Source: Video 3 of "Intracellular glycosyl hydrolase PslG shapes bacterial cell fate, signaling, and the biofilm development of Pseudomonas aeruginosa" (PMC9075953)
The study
PslG is an intracellular enzyme that can hydrolyse PSL, a sticky exopolysaccharide of the biofilm matrix; its gene lies within the psl operon that makes PSL. The authors delete pslG or mutate its catalytic sites and follow morphology, motility, division and biofilm development, largely by single-cell tracking.

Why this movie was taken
It is an example of individual bacteria of strain PBAD-psl ΔpslG, which lacks pslG and has the psl promoter replaced by an arabinose-inducible one, so PSL production depends on arabinose. The caption does not state the arabinose concentration; the paper's induced condition is 0.5%. Flow-cell experiments used Jensen's medium at 30 °C and a 100× oil objective. Single greyscale panel, apparently bright-field with no fluorescent marker; cells in focus look light against grey. One image every 5 min for 3.5 h, played at 5 frames per second; the file contains many repeated frames. Scale bar 5 µm.

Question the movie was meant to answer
How do cells of this strain grow and divide over time, and how are the daughter cells arranged relative to one another?

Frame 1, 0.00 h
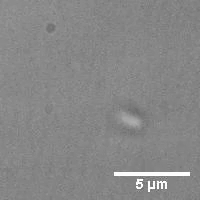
A single *Pseudomonas aeruginosa* rod sits alone on the flow-cell surface, apparently a young cell early in its division cycle: it is only about 2 µm long and shows no visible constriction at midcell. One pole stands out more clearly than the other, so the cell may be tilted, with one end held closer to the glass; blurred focus makes its length approximate.

Such a rod normally elongates by inserting new peptidoglycan along its side wall while it copies and segregates its chromosome. FtsZ then assembles a ring at midcell, the septum is built, and hydrolases split it so that the sisters come apart. In wild-type cells, surface motility driven by type IV pili or flagella then often carries daughters away from each other.

This strain makes PSL, the sticky matrix polysaccharide, only when arabinose drives the operon, and it lacks PslG, the enzyme that can cut PSL. PSL cannot be seen here, so neither its amount nor its location can be judged. The test is whether, without PslG, growth and septation proceed on time and daughters part, or whether they remain joined end to end, perhaps because uncut PSL tethers them. With one cell and no sisters, this frame supplies only the starting point.

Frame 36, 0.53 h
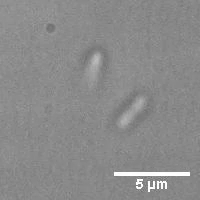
The founder has flattened against the glass and is elongating, but it has not divided. In the first 10 minutes it pivots through a large angle with little net travel, and both poles come into similar focus, supporting the earlier idea that it was tilted. Its length then rises from roughly 2.2 to 2.5 µm, consistent with side-wall growth, with no clear constriction. Some of the increase from the first frame is probably just the loss of tilt.

The second rod is a visitor, not a daughter: it enters from outside the field, passes within about a cell width of the founder and continues on, covering about 10 µm in some 20 minutes. Its front pole is usually sharper than its blurred rear, so it probably crawls with that pole near the glass, pulled by type IV pili, which cannot be seen here; flow could contribute. Lacking PslG therefore does not abolish surface movement in this cell, and this close pass did not make the two stick together. Whether sisters stay joined remains untested.

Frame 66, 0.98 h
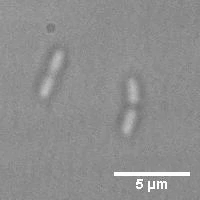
The founder has built its septum and is now splitting into two similar-sized daughters, so division proceeds without PslG. It keeps elongating, from about 2.5 to 3.3 µm, while a shallow waist appears at midcell and deepens over roughly 15 to 20 minutes, as expected when FtsZ-guided wall synthesis closes inward. The last step is quick: within the final 5 minutes the two halves, each about 1.7 µm long, become distinct and the pair bends by some 20 to 25° at the junction. The bend suggests that the rigid shared wall has been cut, though a thin bridge or PSL tether could still link the new poles. The sisters remain end to end, but so soon after division that is not yet evidence of failed separation.

The visitor has gone. A rod, perhaps the same one returning, arrives standing on one pole, lies flat, then pivots. It is about 3.3 µm long with a midcell waist, so it too is approaching division.

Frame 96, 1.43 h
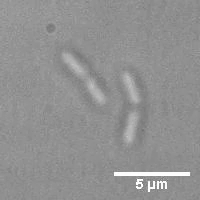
The founder's daughters have begun a new growth cycle without moving apart. Each lengthens from about 1.7 to 2.2 µm, with no visible new waist, so PslG is not needed for the sisters to keep growing. Their new poles stay about half a micrometre apart. The bend between them opens to nearly 40° by 1.20 h, then relaxes to about 30°: a flexible junction that holds, consistent with a PSL tether or leftover wall bridge, though adhesion of each cell to the glass could also keep them there.

The second rod grows from about 3.3 to 4.2 µm while its waist deepens into two similar halves. They kink only slightly, so septation is complete or nearly so, but bright-field cannot show a remaining bridge. The halves swing together through nearly 60° while the outer pole farthest from the founder pair stays almost fixed, suggesting that this pole is anchored and the halves remain mechanically linked. Pili or flow could drive the swing. It brings them nearer the founder pair, without contact.

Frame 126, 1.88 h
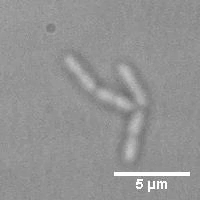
Both families are heading for another division while still joined end to end, so the sister links outlast most of a cell cycle. The founder's daughters lengthen from about 2.2 to roughly 3 µm, a doubling time near an hour. In one of them a waist appears by 1.80 h and deepens, presumably FtsZ-guided constriction; its sister shows no clear waist yet. Their bend widens again to about 40°, but the facing poles stay about half a micrometre apart.

The visitor's halves grow from about 1.9 to 2.5–2.8 µm. Their kink straightens and then reverses, reaching about 25° the other way, supporting a cut septum with a flexible link. The outermost pole barely moves, so elongation probably supplies most of the push that steadily drives the inner cell toward the founder sisters' junction, with less need for pili. That cell now nearly touches the junction, and a faint waist may be forming in it. Whether the families adhere, or PSL forms the links, cannot be told here.

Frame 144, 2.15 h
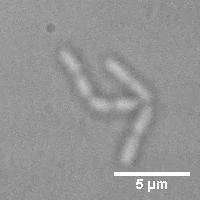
The visitor's family is becoming an end-to-end chain, because its cells start the next division before the older link is lost. The inner cell divides first: its waist deepens until, by 2.06 h, two halves are distinct. Its sister follows, with a waist that pinches deeply and kinks by about 12° by 2.15 h, though a finished septum cannot be confirmed. The founder daughter that was already pinched keeps much the same waist while growing from about 3 to 4 µm, longer than the founder was when it split, and its halves kink by about 10°; it may therefore already be two cells. The other founder daughter reaches about 4 µm with only a faint waist. Division is therefore asynchronous but still proceeds without PslG; the failure lies more in parting than in septation.

Continued growth now deforms both families. The visitor chain bows at its old junction, from about 25° to 50°, and its outermost pole slides about 0.4 µm outward, so that anchor is not rigid. The founder sisters fold further, from about 50° to 75°, as their junction shifts away from the visitor's tip. The tip is probably pushing there, yet the sisters stay paired, favouring a flexible tether; PSL, residual wall and surface adhesion remain possible contributors.

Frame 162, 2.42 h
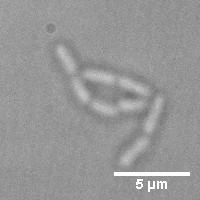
Both founder daughters now look divided, each being two distinct cells of about 2.0–2.4 µm, and the visitor's outer cell has divided too. The two sisters kept different schedules: one had carried a deep waist since 1.88 h, about 55 minutes after the founder split, whereas the other pinched deeply only now, after about 80 minutes. Each family is a chain of four, so without PslG, cells complete a second round of division while sisters stay end to end.

The new junctions act as hinges. The halves of the early-dividing daughter kink about 20° one way, then about 25° the other within 5 minutes, confirming that the septum is cut and the remaining link pliable. Her sister's outer pole swings steadily by about 1.7 µm toward the visitor chain, more than elongation alone explains; pivoting, pili or adhesion may contribute. The families now nearly enclose a patch of glass.

At the founder sisters' original junction, the gap widens slightly, from about 0.6 to 0.8 µm, as the visitor's advancing tip probably presses there. The link may be stretching or weakening, but the sisters have not dispersed.

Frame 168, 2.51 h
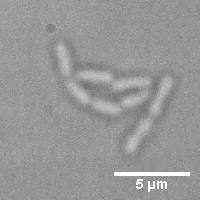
The founder sisters' original link is loosening or stretching, while the younger links hold. The pair of cells descended from one founder daughter travels about 1 µm in 5 minutes, nearly along its length, and carries its leading pole past the facing pole of the other pair. Those poles were about 0.8 µm apart and are now about 1.2 µm apart, so end-to-end order is giving way to an offset arrangement. Within the moving pair, the cells shift together and their kink relaxes from roughly 30° to 10°, so they are probably still joined. Growth over 5 minutes is too small to explain the slide; pili, flow or release of stored bending strain could.

Pushing seems to spread through both families. The other founder pair advances about 0.5 µm against the visitor chain's outermost junction, which is displaced as far and folds from near straight to about 30°, yet stays paired. The chain's inner tip swings the same way as its founder neighbours, suggesting contact or shared matrix.

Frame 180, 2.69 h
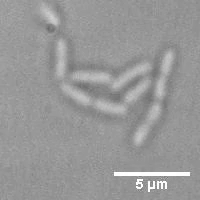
The founder sisters' original end-to-end link now looks broken or greatly stretched, but the two pairs still seem mechanically coupled. The offset pair slides past its sister pair again, mainly in the first 5 minutes. Afterwards its rear pole is nearly still while its leading pole advances about 0.5 µm, as growth alone could do. The once-facing poles separate from about 1.2 to 1.6 µm. The nearest founder cell and the visitor chain's tip both turn about 20° the same way, suggesting drag through contact or matrix, perhaps PSL.

The younger links hold while bending: the other founder pair's junction folds from roughly 15° to 35°, and the visitor's outermost junction folds further as that pair's opposite pole presses toward it.

Both cells of the sliding pair reach about 3 µm and develop waists, clearer in the leading cell, so a third division round is probably starting. A new rod, its far end blurred, arrives within about 1 µm of the visitor chain's outer pole without visible contact.

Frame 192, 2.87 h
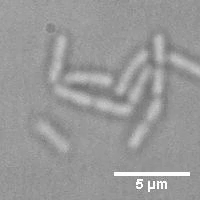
The third division round has begun. In the offset founder pair, the leading cell has split into two of about 1.6 µm and its sister is deeply pinched, so this pair is becoming a chain of four. The timing fits an ordinary cycle: their mother showed a comparable deep waist at 1.88 h and these cells reached it near 2.7 h, roughly 50 minutes later, while the pair's summed length about doubled. Their cousins, about 3 µm long or more but products of the later-dividing sister, show no clear waist.

The leading cell's new junction kinks about 15° one way, then about 5° the other, a milder version of the earlier hinges. Its outer half swings back toward the sister pair, and the once-facing poles close from about 1.6 to 1.4 µm, so their lost end-to-end link has not led to dispersal.

Crowded growth probably deepens the folds: the other founder pair's junction goes from about 35° to 60°, its gap widening. The cell on the outer side of that fold has itself bowed, turning about 40° along its length, so the load is carried by the cell wall as well as the link. The visitor's outermost junction approaches 80°, yet stays paired. The earlier newcomer has left; another rod pivots beside the new division site, while a third lies apart.

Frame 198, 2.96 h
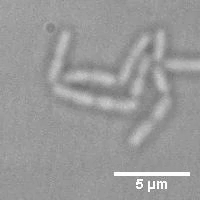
The third division round is spreading into the visitor family while its members stay end to end. Its inner tip cell, without a clear waist 5 minutes ago, is now pinched into two halves, though a finished septum cannot be confirmed. The neighbouring founder cell has a waist too.

That founder cell also advances about 0.9 µm, roughly along its axis, more than growth alone explains. Its far pole comes within about 1 µm of the offset pair's leading pole. Its link to its own sister survives: the gap there shrinks even as the fold reaches about 70°.

The offset chain now zigzags. Its older junction buckles outward, folding from roughly 25° to 50°, while the chain's ends move little, as growth against anchored ends or pressure from neighbours could produce. Its newest junction kinks about 25° the opposite way, inward, and there the bystander rod, having pivoted about 30°, has its pole against the junction. That pole may be pushing the two young sisters apart. The links flex without parting. The other separate rod has left, so cells of this strain remain mobile when not held in a family.

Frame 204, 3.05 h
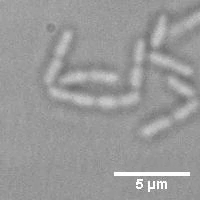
Sister links now fail in the founder family, while the visitor family divides again and stays chained. The founder cell that was folded against its sister has left its place within about 5 minutes, so that roughly 40-minute-old link is lost; its own bent body and that sharp fold may have stored strain that helped release it, or pili may have pulled it free. A blurred rod lifting away beyond the offset chain could be this cell.

The offset chain's newest junction opens from about 0.8 to 2.4 µm, with a rod about 3 µm long wedged between the former sisters. This is most simply the bystander: its pole already lay against that junction, it only had to advance about 1 µm and turn about 20°, and it has no waist, whereas the departed founder cell was longer and pinched. This link is younger than others that hold, so applied force, here perhaps a motile cell pushing in, probably matters as well as age. The chain's older junction, displaced about 2 µm, folds from roughly 50° to 110° yet stays paired.

The visitor's outermost, inner tip and adjacent cells now show distinct halves; the fourth has a shallower waist. The founder cell left behind is also deeply pinched. Without PslG, septation proceeds and separation is delayed, not abolished.

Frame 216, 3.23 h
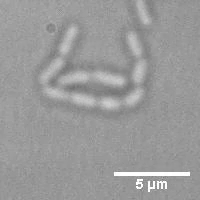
The founder family disperses while the visitor family completes its third division round as an intact chain of eight. Within about 5 minutes the three still-chained cells of the offset founder group vanish from view, whether together or separately is unknown. The long and short rods by their old site then go or pivot off, leaving one whose identity is lost. Pili, flow or released strain could have driven this, so sister links without PslG can give way and allow departure.

The visitor's fourth cell now shows two distinct halves. Growth in the closed space probably buckles the chain: its outermost fold deepens from about 100° to 120°, and the inner tip's newest junction kinks just over 30°. At the adjacent corner the turn is shared between two links and the corner cell itself, whose body bows from nearly straight to about 50° within 10 minutes, so compression loads the wall as well as the junctions. All stay paired.

The remaining founder cell has divided inside this chain; its two halves together lengthen from about 3.7 to 4.4 µm, probably pushing outward on the visitor's fold.

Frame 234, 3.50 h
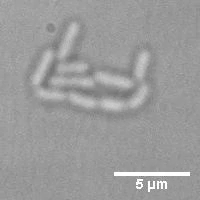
The visitor chain loses end cells' alignment and begins to fold into a side-by-side cluster. Its inner tip cell first kinks further, to just over 50°, then leaves its place within about 5 minutes. A rod of matching length, about 2 µm, appears inside the enclosure and then lies parallel to a founder cell. It is probably that tip cell, moved by pili or released strain, though another arrival cannot be excluded. Thus a link roughly 25–30 minutes old has failed, while older ones hold.

At the opposite end, the two outermost cells slip into a staggered arrangement, poles still close, so a loose tether may remain. The enclosed founder sisters together grow from about 4.4 to 5.5 µm and also become offset; crowding probably pushes the outer arm outward. The corner cell keeps its earlier bow of about 50–55° as it lengthens, even though the tip cell beyond it has gone, so losing that end neighbour did not let it straighten.

Overall, three rounds of growth and septation proceed without PslG, but sisters often stay chained; whether PSL forms the links remains unseen.

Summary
*P. aeruginosa* rods elongate, constrict at midcell and split while their daughters' new poles stay paired, so growth turns single cells into hinged chains. The founder flattened onto the glass and divided near 0.98 h. A mobile rod settled nearby and founded a second family, visibly two halves by 1.43 h. By 2.42 h each family had four cells end to end.

Continued growth then probably supplied much of the force that bowed the chains, folded their junctions, bent some cell bodies and pressed the families together; pili and flow may have contributed. The founder family's oldest link gave way from 2.51 h. A third division round was under way by 2.87 h. More founder links then failed, one of them as a bystander rod pushed its pole between two new sisters, and most members had left by 3.23 h. The visitor family reached an intact chain of eight by then. At 3.50 h its remaining chain curves around two founder sisters and one short rod, probably its displaced tip cell. Septation therefore continues without PslG, while final parting is often delayed and occasionally abrupt.

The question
The movie answers the descriptive question clearly. Cells elongate and divide asynchronously, usually near midcell, and daughters usually remain end to end with a small gap and a flexible bend. The frames at 1.43 and 2.51 h show pairs and then chains; 2.96 h shows a new division before older links are lost; 3.50 h shows a long-lived chain beside offset, side-by-side cells.

It answers the cause only partly. This movie has no PslG-positive control, though in the study's companion movies PAO1 cells mostly scatter early on while ΔpslG descendants stay in chains and clumps, so chaining tracks loss of PslG. PSL is unlabelled and the caption omits the arabinose dose. In another study, deleting pslG in PAO1 lowered PSL by up to 80%, so PslG also helps make PSL [PMC6813494]; a tether of uncut PSL therefore cannot be assumed to mean more PSL. The links could be PSL, residual wall or envelope, or adhesion to the glass, and one field with two families gives no frequency.

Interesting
1. Link survival did not simply follow age. Some junctions under about 40 minutes old failed while older, sharply folded ones held, so force or local link composition may matter. Moderately sure; gaps and departures are visible, but forces are not. Test by tracking many junctions with membrane and PSL stains, under varied flow and in pilus-deficient cells.

2. Passing rods came close and left, and one whose pole lay against and then between founder sisters also went, while most sisters stayed paired. The link may be specific to new poles rather than general stickiness. Low to moderate confidence, because contacts were few and identities were lost between images. Test by staining PSL at septa, comparing sister with non-sister contacts, and adding purified PslG to see whether it releases sisters.

3. The founder's two daughter lineages kept different schedules that partly evened out. Timed between similar waist depths, one daughter took about 65 minutes and its own daughters about 50; the other took about 95 minutes, grew longer, and its daughters took only about 40. Cells born long may divide sooner, as size control would predict. Low to moderate confidence: few cells, 5-minute sampling, a waist that depends on focus, and 40 images at 5 minutes span 3.25 h rather than 3.5 h, so durations may be some 8% too long. Test with fluorescent FtsZ, a membrane dye and faster imaging across many lineages.

